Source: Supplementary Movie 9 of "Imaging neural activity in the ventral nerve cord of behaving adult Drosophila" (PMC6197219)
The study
The authors open the dorsal thorax of adult female Drosophila and use 2-photon microscopy to record from nerve cord neurons, and from axons linking brain and nerve cord, while the fly moves its legs on an air-supported ball.

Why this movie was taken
To record one pair of descending neurons, the MDNs, during behaviour (MDN-1>GCaMP6s; tdTomato). Top left: raw coronal section of the cervical connective, with left and right MDN axons outlined in white; GCaMP6s (cyan) reports calcium, tdTomato (red) is an activity-independent reference. Bottom left: infrared video of the fly on the ball, with a clock in seconds (81.38 to 119.96 s). Right, top to bottom: %ΔR/R (GCaMP6s/tdTomato ratio change) for right and left neurons, then forward, sideways and rotational velocity from ball tracking; positive v_forward is forward walking, negative backward. The dashed vertical line appears to mark the current time; traces extend about 5 s either side. No scale bar; playback speed is not known.

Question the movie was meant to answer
How does activity in the left and right MDNs vary over time, and does it relate to each other and to the fly's movements?

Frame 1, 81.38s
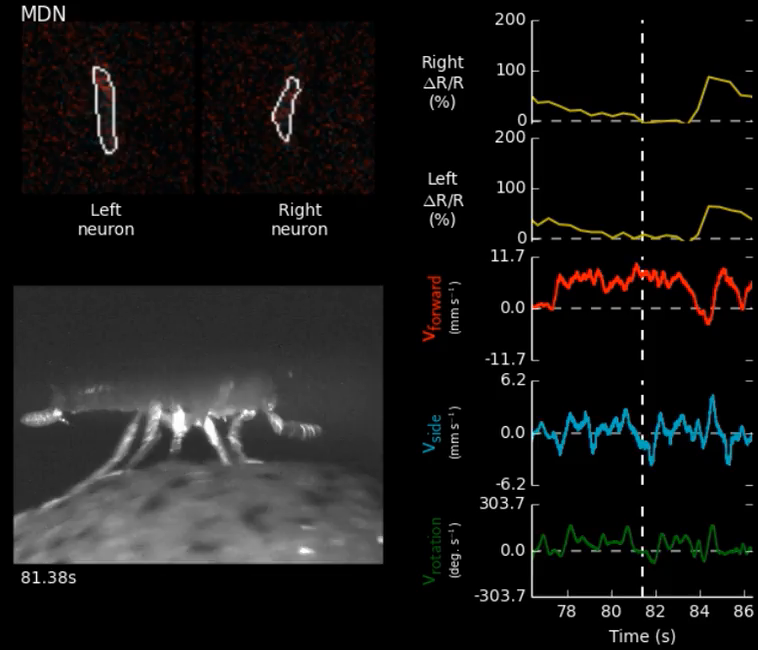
The moonwalker descending neurons (MDNs) are command-like cells whose axons run from the brain through the cervical connective to the nerve cord, where they influence leg motor circuits. In other work, activating them makes flies walk backward. Here, calcium entering during spiking should raise GCaMP6s relative to tdTomato, which corrects for tissue movement, so a rise in ΔR/R reports increased activity. The experiment asks whether the left and right axons become active together, and whether they do so when a fly reverses spontaneously.

At present the pair is quiet while the fly walks forward at roughly 8 mm/s. Right ΔR/R sits at baseline and left only slightly above it, and the outlined axons show little GCaMP6s over sparse tdTomato signal. Both ratios have drained from about 40% over the preceding four seconds, a decline that began around the start of this forward bout. GCaMP6s releases calcium slowly, so the tail probably outlasts the spiking that caused it.

The traces ahead already show a test: near 84.4 s both neurons rise together, right to about 90% and left to about 65%, as forward velocity dips below zero. Such coupling would fit a backward-walking role, but correlation alone cannot show that the MDNs cause the reversal.

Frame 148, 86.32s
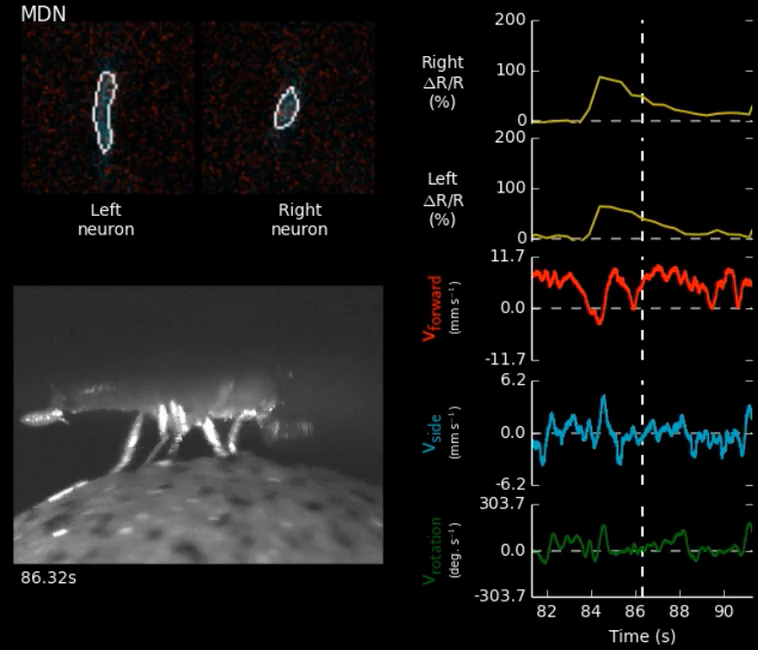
The MDN pair has fired together around a brief reversal and is now probably quiet again, with calcium still clearing. The fly began slowing at about 83 s, before either ratio clearly rose. Both axons then brightened in GCaMP6s as velocity crossed zero near 83.9 s, and both ratios peaked near 84.4 s, alongside the fastest backward movement (about 3 mm/s). This matched timing suggests shared input or coupling between the two cells. Ratio points come only about every half second and GCaMP6s lags spiking, so the order cannot show whether MDN firing preceded the slowing.

The fly was walking forward again by about 84.6 s, with a sharp turn and sideways step, while ΔR/R fell only to about 50% right and 40% left by now. Near 85.9 s it almost stopped without reversing, and neither ratio rose again. That favours a link to reversal over mere slowing, although the decaying signal could hide a weak response.

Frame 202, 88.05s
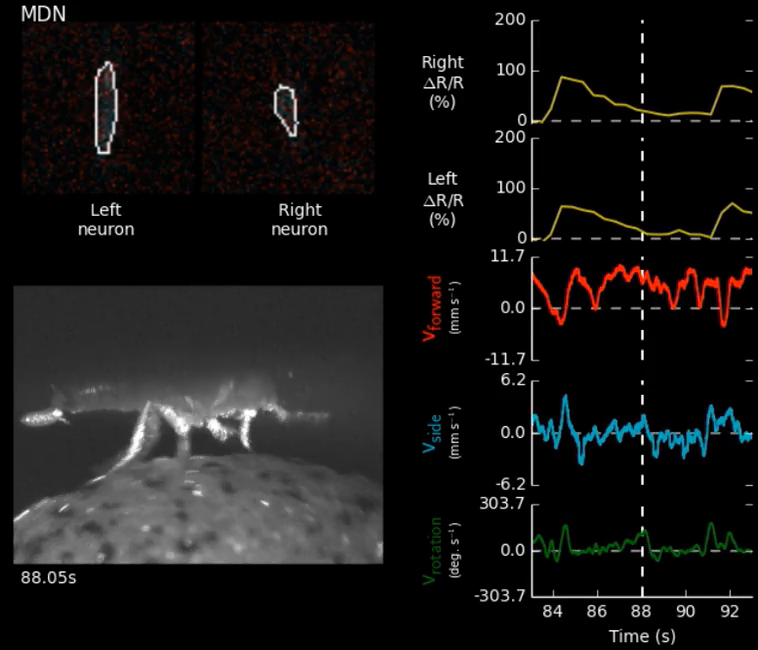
The MDN pair stays largely silent through a fast forward bout, so calcium keeps clearing from both axons. ΔR/R falls smoothly from about 50% to 20% on the right and from about 40% to 15% on the left, and GCaMP6s dims inside both outlines. Halving takes roughly one and a half to two seconds, slow enough to be mostly calcium removal and indicator unbinding rather than continued firing.

Meanwhile the fly accelerates to about 9 mm/s and then turns, with rotation reaching roughly 130°/s around 88 s. That is close to the turn that followed the reversal at 84.4 s, yet neither ratio rises this time, so turning alone does not explain the earlier response.

The traces ahead offer a stronger comparison: near-stops at about 89.4 and 90.6 s bring at most a small left-sided bump, whereas both neurons rise strongly around the next reversal, near 91.7 s. A turn just before it leaves their trigger uncertain.

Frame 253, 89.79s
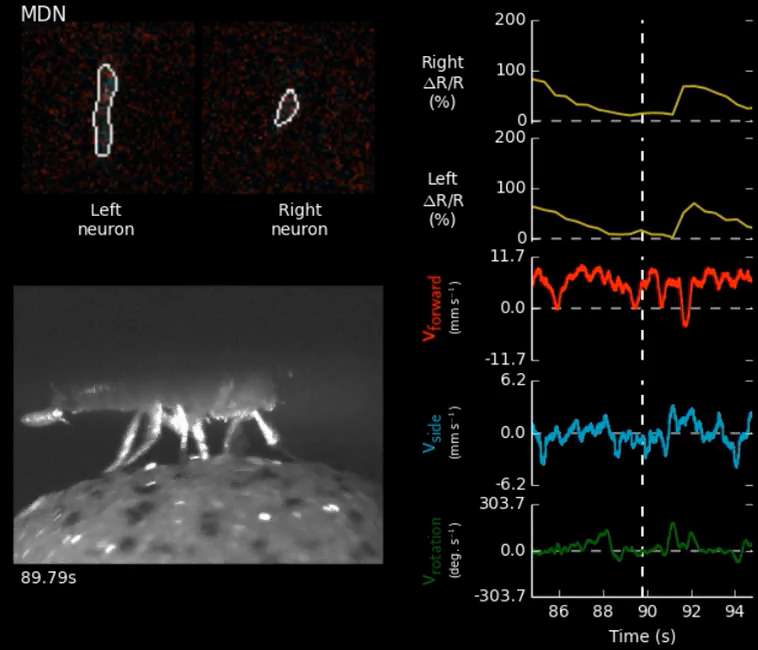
The MDNs stay almost silent while the fly brakes without backing up, giving a cleaner test than the near-stop at 85.9 s, because the earlier calcium has now mostly cleared. Forward velocity falls from about 8 mm/s to roughly zero near 89.5 s, when one leg, apparently a front leg, is held outstretched off the ball; by 89.8 s the fly is walking forward again at 5 to 6 mm/s.

Across this pause, right ΔR/R levels off near 15%, and left rises only from about 10% to 17%, compared with peaks of 90% and 65% at the reversal. The small left bump, essentially one sample, could be weak firing or noise as the axon's outline changes shape. Strong paired firing therefore is not needed for stopping. Probably other descending or local nerve cord circuits halt the legs, with the MDNs strongly recruited only when the fly goes on to reverse.

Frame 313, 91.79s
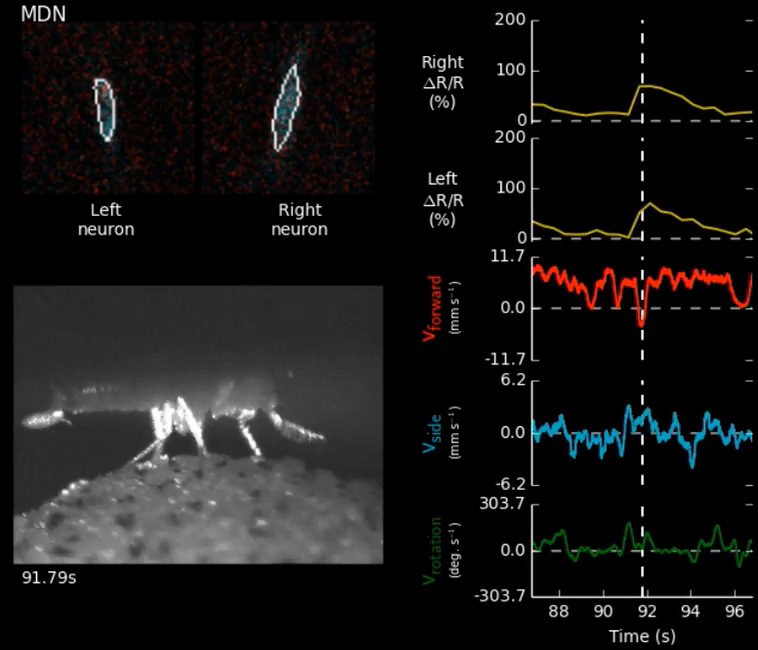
The MDN pair fires together again as the fly reverses, this time from low calcium, so the rise must reflect fresh activity. The fly almost stopped near 90.6 s without recruiting either cell: right ΔR/R stayed near 15% and left drifted down toward 3%. It then turned at about 180°/s near 91.15 s, and both ratios were still low at that point. By the next sample, around 91.65 s, right had jumped to about 70% and left to about 50%, with GCaMP6s now bright in both axons as the fly backs up at about 4 mm/s.

A second paired response strengthens the link to reversal over braking. The turn could still have contributed, given indicator lag, but the turn at 88 s evoked no rise. Right ΔR/R is lower than the 90% at the earlier, slightly slower reversal, so the right cell's amplitude does not simply track backward speed; that earlier reversal lasted about 0.7 s, so duration may matter more. Probably the MDNs help trigger or permit backing. Two events cannot show whether they also set its vigour, and sampling cannot establish which came first.

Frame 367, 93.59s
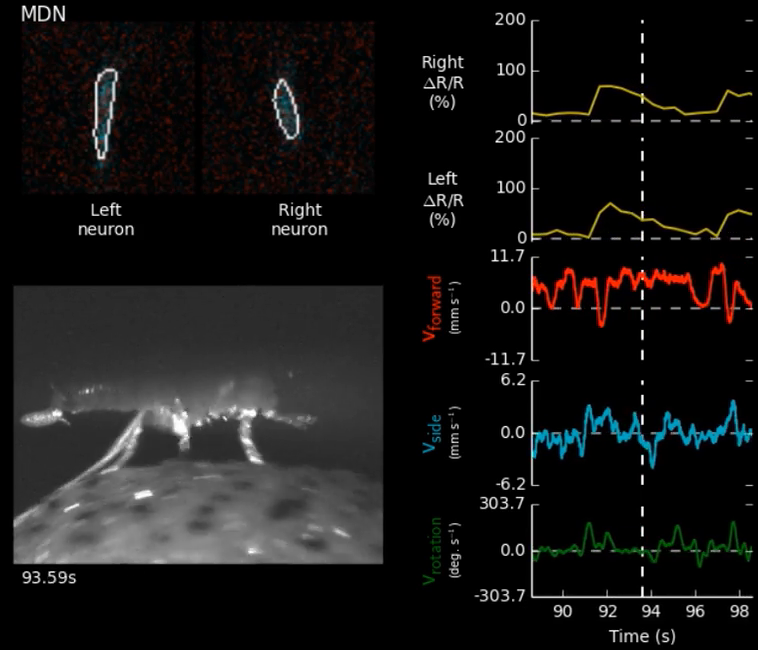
The MDN response outlasts the reversal by only a short time, then calcium drains from both axons as forward walking resumes. The fly stops backing up just before 92 s and is already stepping forward at about 5 to 6 mm/s by 92.05 s, later reaching 8 to 9 mm/s. Right ΔR/R holds near 70% until about 92.2 s, whereas left climbs to about 70% around 92.1 s. By now they have fallen to about 48% and 40%.

This late left peak probably reflects slow GCaMP6s kinetics and sparse sampling, but extra left firing during the roughly 120°/s turn near 92 s is possible. Elevated ΔR/R during forward walking is therefore mostly the trace of earlier spiking, although weak residual firing could be hidden in it.

The traces ahead show a near-stop around 96.3 s with only a small left bump, then a third paired rise at the reversal near 97.5 s, again favouring reversal over braking.

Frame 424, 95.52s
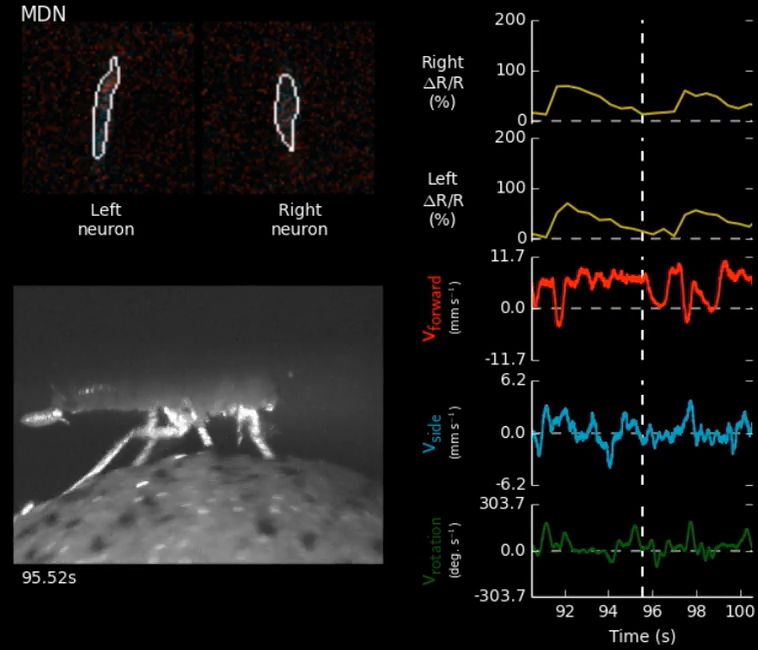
The MDN pair appears to fall silent during sustained forward walking, and calcium clears from both axons almost back to the level before the last reversal. Right ΔR/R drops from about 48% to 13% and left from about 38% to 15%, with brief shoulders that are too small to read as firing, especially as the right axon's outline changes size. The fly holds 6 to 8 mm/s throughout, so steady walking does not need strong MDN activity.

The fly also sidesteps at about 4 mm/s near 94.1 s, then turns at roughly 160°/s near 95.2 s. That turn is close in size and the same in direction as the one just before the 91.7 s reversal, yet neither ratio rises, nor does either rise clearly in the half second of trace that follows. This makes turning alone an unlikely trigger of the earlier paired response. Probably the MDNs receive shared input tied to the decision to back up, though a few weak spikes could escape detection.

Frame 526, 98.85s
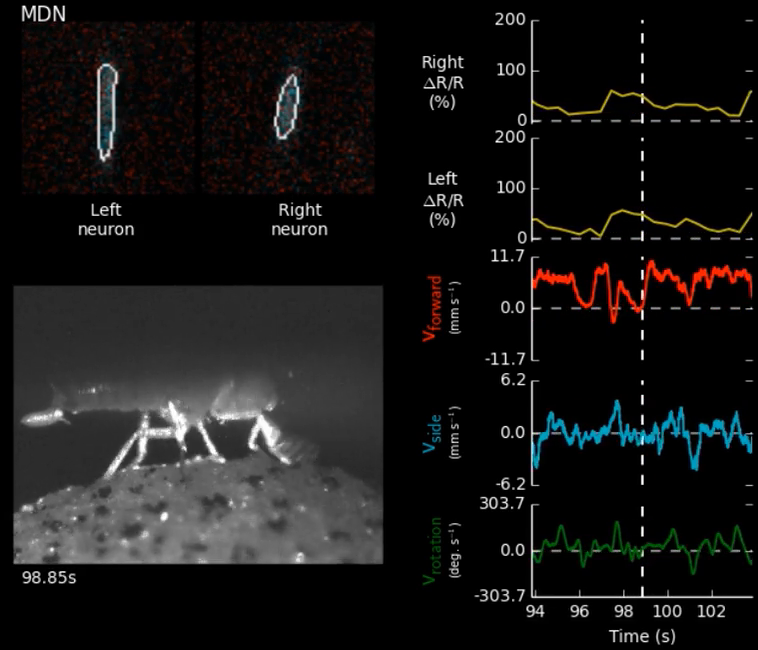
The MDN pair fires a third time with a reversal, after ignoring another near-stop. Forward velocity falls to about 0.5 mm/s near 96.3 s, yet right ΔR/R stays at 15–20% and left shows only a bump to about 20%. Similar left bumps at near-stops hint at weak one-sided activity, though each is close to noise.

The fly then accelerates to about 10 mm/s before abruptly backing up at about 3 mm/s near 97.55 s. Both axons are still dim at 97.2 s, but by about 97.45 s right has reached about 60% and left 47%. This precedes the peak turn and sidestep near 97.7 s, so the turn probably did not cause the rise. With GCaMP6s lag, spiking may have begun during braking, but sampling cannot prove that.

The ratios then linger near 50% until now, perhaps sustained by weak further firing as the fly stops and barely backs up near 98.7 s; slow calcium clearance could also contribute.

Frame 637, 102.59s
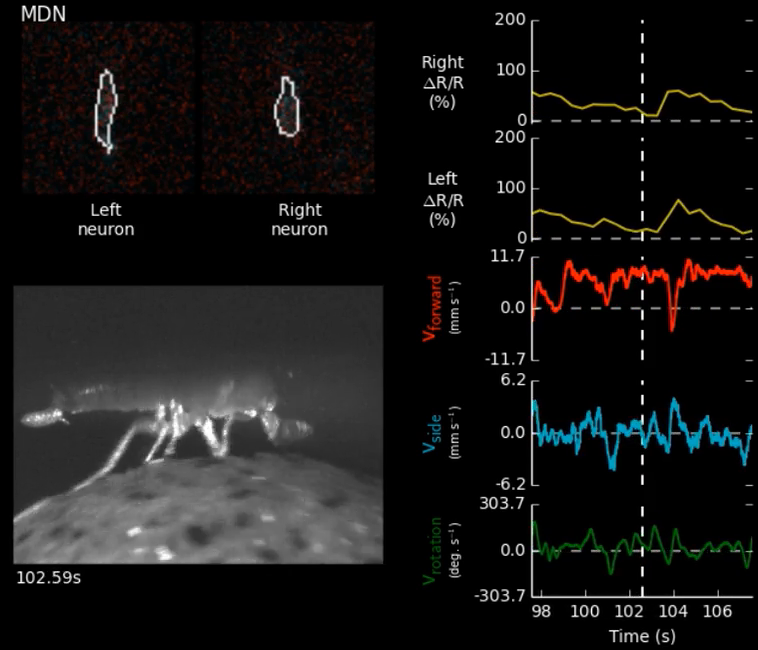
The MDN pair mostly falls quiet as the fly returns to forward walking, accelerating to about 10 mm/s by 99.3 s. Both ratios roughly halve, right within about 1 s and left within about 1.5 s. Over the preceding 1.4 s they had declined little, but right calcium held about as long after the 91.7 s reversal, and left after the 84.4 s one, when the fly was already walking forward. The plateau therefore need not mean extra firing around the stop near 98.7 s; slow calcium clearance can account for it.

The decay is then interrupted. Left ΔR/R rises from about 24% to 40% near 100.85 s as the fly brakes to about 1 mm/s, and GCaMP6s itself brightens slightly in the left axon, while right holds near 33%. This is the largest left bump at a near-stop so far, so weak MDN activity during braking is more plausible than I suggested. A turn of about 150°/s, opposite to the earlier ones, follows near 101.15 s and could also be involved. By now both ratios are below 20% again.

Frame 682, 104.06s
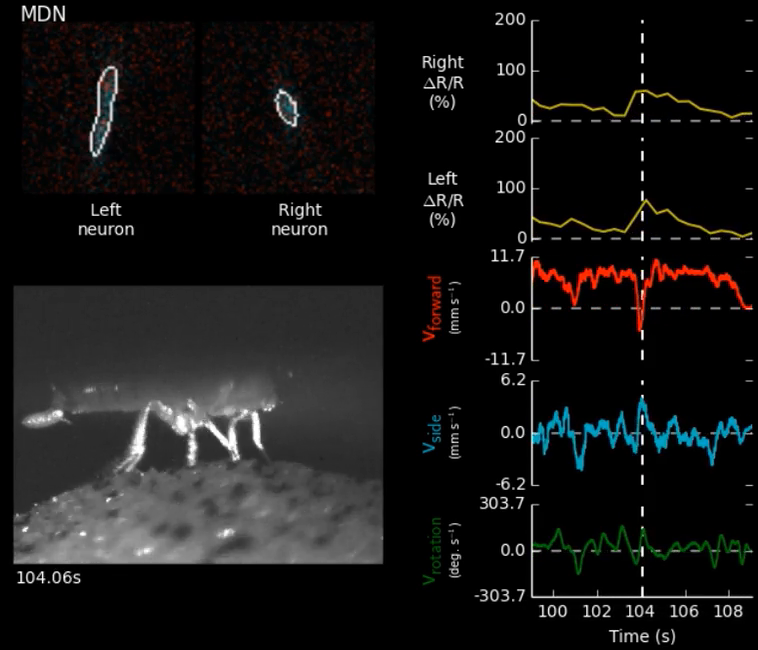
The MDN pair fires together during the fly's fastest reversal so far, starting from two quiet cells. At about 103.25 s right ΔR/R is near 10% and left near 15%, even though the fly has just turned at roughly 160°/s, so that turn did not strongly recruit them. By about 103.8 s they reach about 58% and 48%, with GCaMP6s brightening inside both outlines. At that moment forward velocity is plunging from about 8 mm/s toward zero; it bottoms near −5 mm/s at 103.9 s and is back around zero now.

The rise therefore registers at about the switch from forward to backward motion. GCaMP6s lag hints that spiking began during braking, but the sampling is too sparse to prove it.

Right's plateau near 60% is well below the 90% reached in the slower but longer first reversal. Left peaks have so far ranked with backing speed, at about 56, 64 and 70% for reversals of about 3.0, 3.5 and 3.9 mm/s, and left is still climbing past 60% in this faster one. Shared input or coupling probably recruits both cells. Left calcium may grade with the speed of backing, whereas right calcium may depend more on how long backing lasts, but a few events cannot settle this.

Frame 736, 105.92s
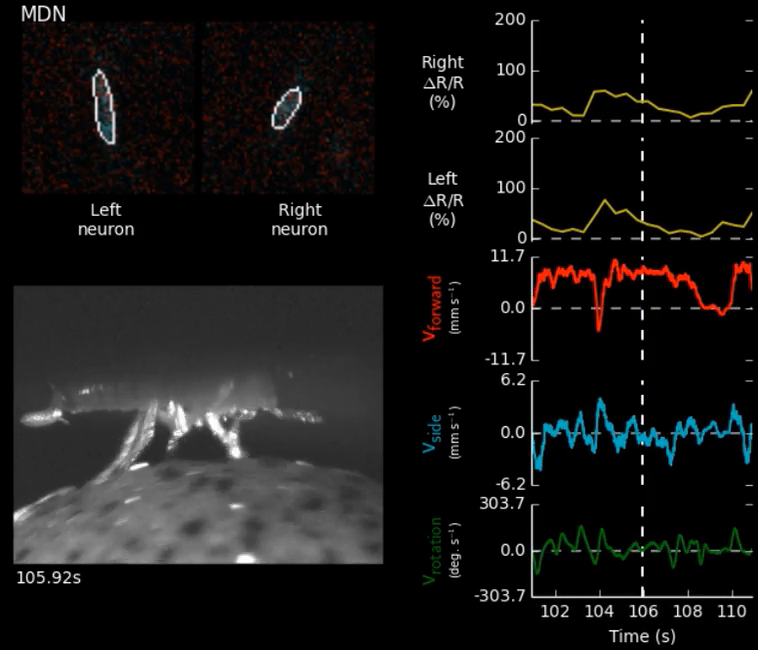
The MDN pair winds down after the reversal, and calcium clears from both axons as the fly walks forward again. Velocity climbs from about zero to 11 mm/s by 104.7 s, then settles near 8 mm/s. Left ΔR/R peaks at about 77% near 104.25 s, when the fly is already stepping forward, and is now about 34%; right falls from about 60% to 40%. As after the 91.7 s reversal, the late left peak probably reflects GCaMP6s lag and sparse sampling.

Both ratios dip and recover by several percent around 105.2 s, with no braking or sharp turn. A little shared firing could cause this, but each bump is one sample and the axon outlines are changing shape, so common tissue movement is also plausible.

The traces ahead bring a gentler test: a slow stop and slight backing near 109.5 s with both ratios only near 30%, then a stronger paired rise near 110.9 s after forward walking has resumed, which a strict reversal link would not predict unless another reversal follows.

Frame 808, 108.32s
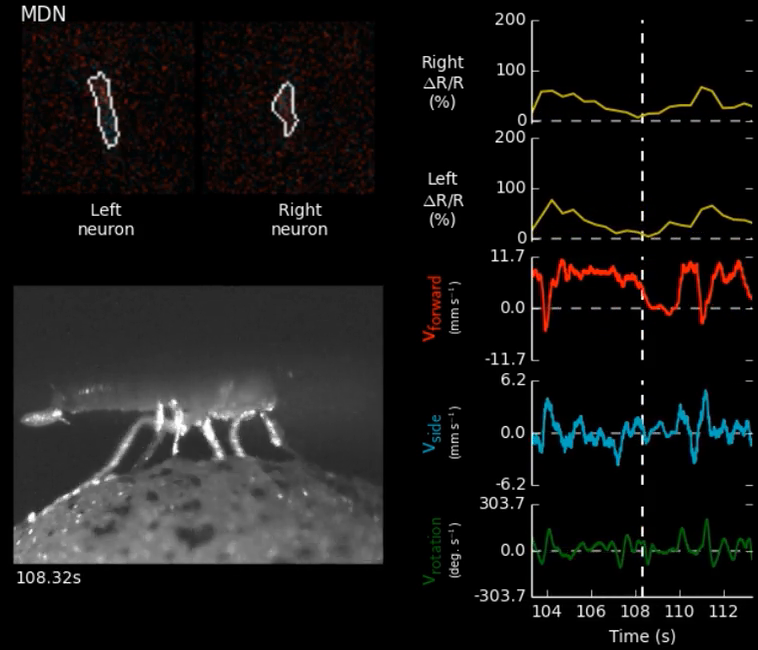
The MDN pair is quiet again, and the fly begins a gradual slowdown without recruiting either cell. Right ΔR/R drains from about 40% to 8–13%, and left from about 34% to 12% by 107.1 s, then stays near that level. The shared dip and recovery near 105.2 s therefore led to no sustained firing. A sidestep of nearly 4 mm/s and turns of about 100°/s in both directions near 107.2–107.6 s leave both ratios low.

Forward velocity holds near 8 mm/s until about 107 s, eases to 6–7, and is now falling through 5 mm/s with several legs planted on the ball. Other circuits probably drive this early braking, though GCaMP6s lag could hide spiking that has only just begun.

The traces ahead answer my earlier doubt: another reversal, about −3.5 mm/s near 111 s, accompanies the paired rise to about 65%. The gentler backing near 109.5 s, only about −1 mm/s, brings modest rises in both cells from low calcium, suggesting weaker recruitment.

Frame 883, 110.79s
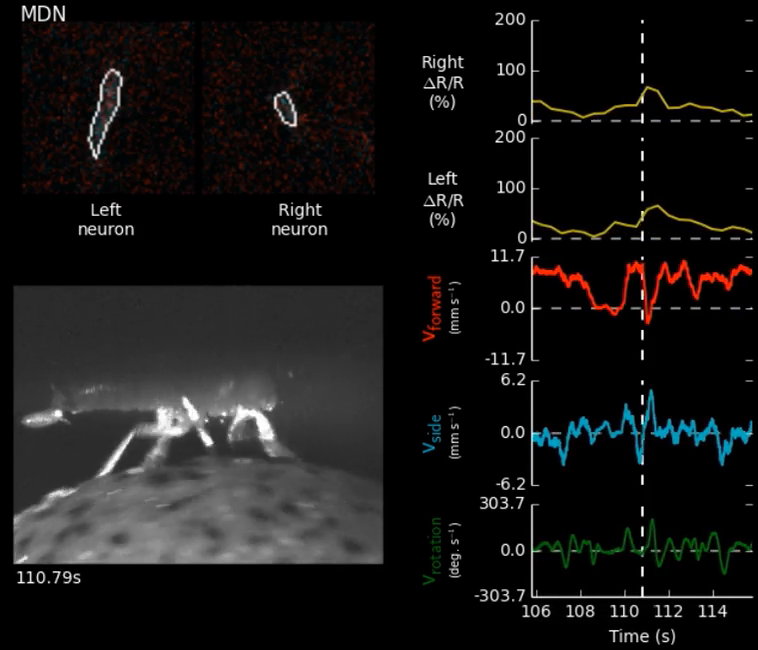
The MDN pair separates stopping from backing within a single pause. The fly halts by about 108.7 s and stays near zero velocity until about 109.1 s, while right ΔR/R remains near 15% and left dips to about 4% before reaching only 11%. Only as it edges backward, at about −1 mm/s near 109.5 s, do the ratios rise to about 29% and 33%. Weak paired firing with gentle backing is plausible, although a front leg also stretches forward off the ball then and could be linked.

The fly next accelerates to about 10 mm/s. Left calcium falls to about 25% and right stays near 31%; slow clearance, noise or weak right firing could explain the difference. A turn of about 140°/s near 110.1 s brings no further rise.

Both ratios are now on a steep rising line as forward velocity begins plunging, just after a sidestep of about 3.4 mm/s near 110.7 s. That line joins samples half a second apart, so it cannot show whether MDN firing preceded the sidestep or the braking.

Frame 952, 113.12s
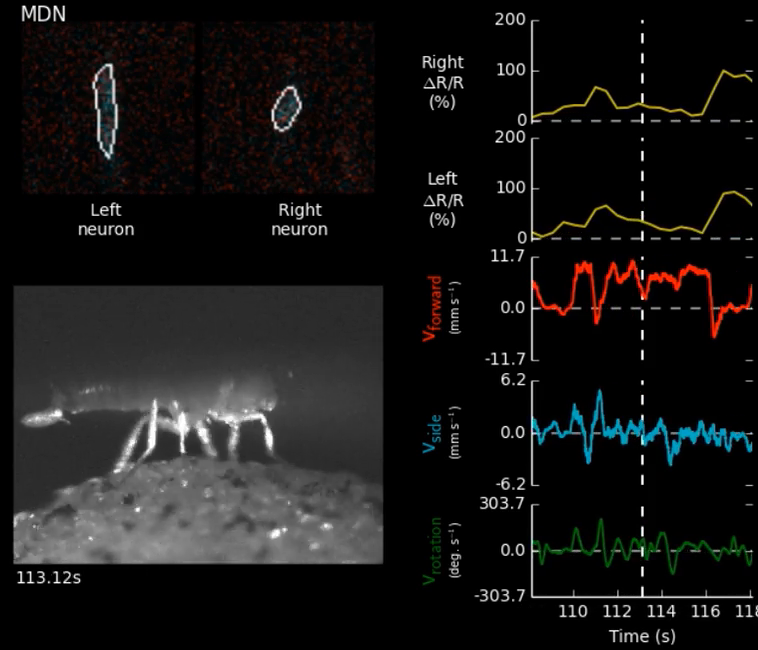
The MDN pair fires with this fifth strong reversal, then calcium falls as the fly walks forward again. By about 111.0 s, as backing reaches roughly −3.5 mm/s, right ΔR/R is near 67% and left near 58%, with GCaMP6s brightening in both axons. The turn of about 200°/s and 5 mm/s sidestep peak slightly later, near 111.2 s, so the initial rise probably does not depend on them.

Right then drops from about 60% to 26% in half a second, too fast for the clearance seen earlier; the axon's outline shrinks around then, so measurement probably contributes. Left declines more gradually, to about 36%.

The fly is now braking sharply again, from about 10 to below 4 mm/s. Right rises only from about 28% to 35% and left merely flattens, so any recruitment is weak. The traces ahead show the fastest reversal yet, about −6.5 mm/s near 116.4 s, accompanied by rises to about 100% and 90%.

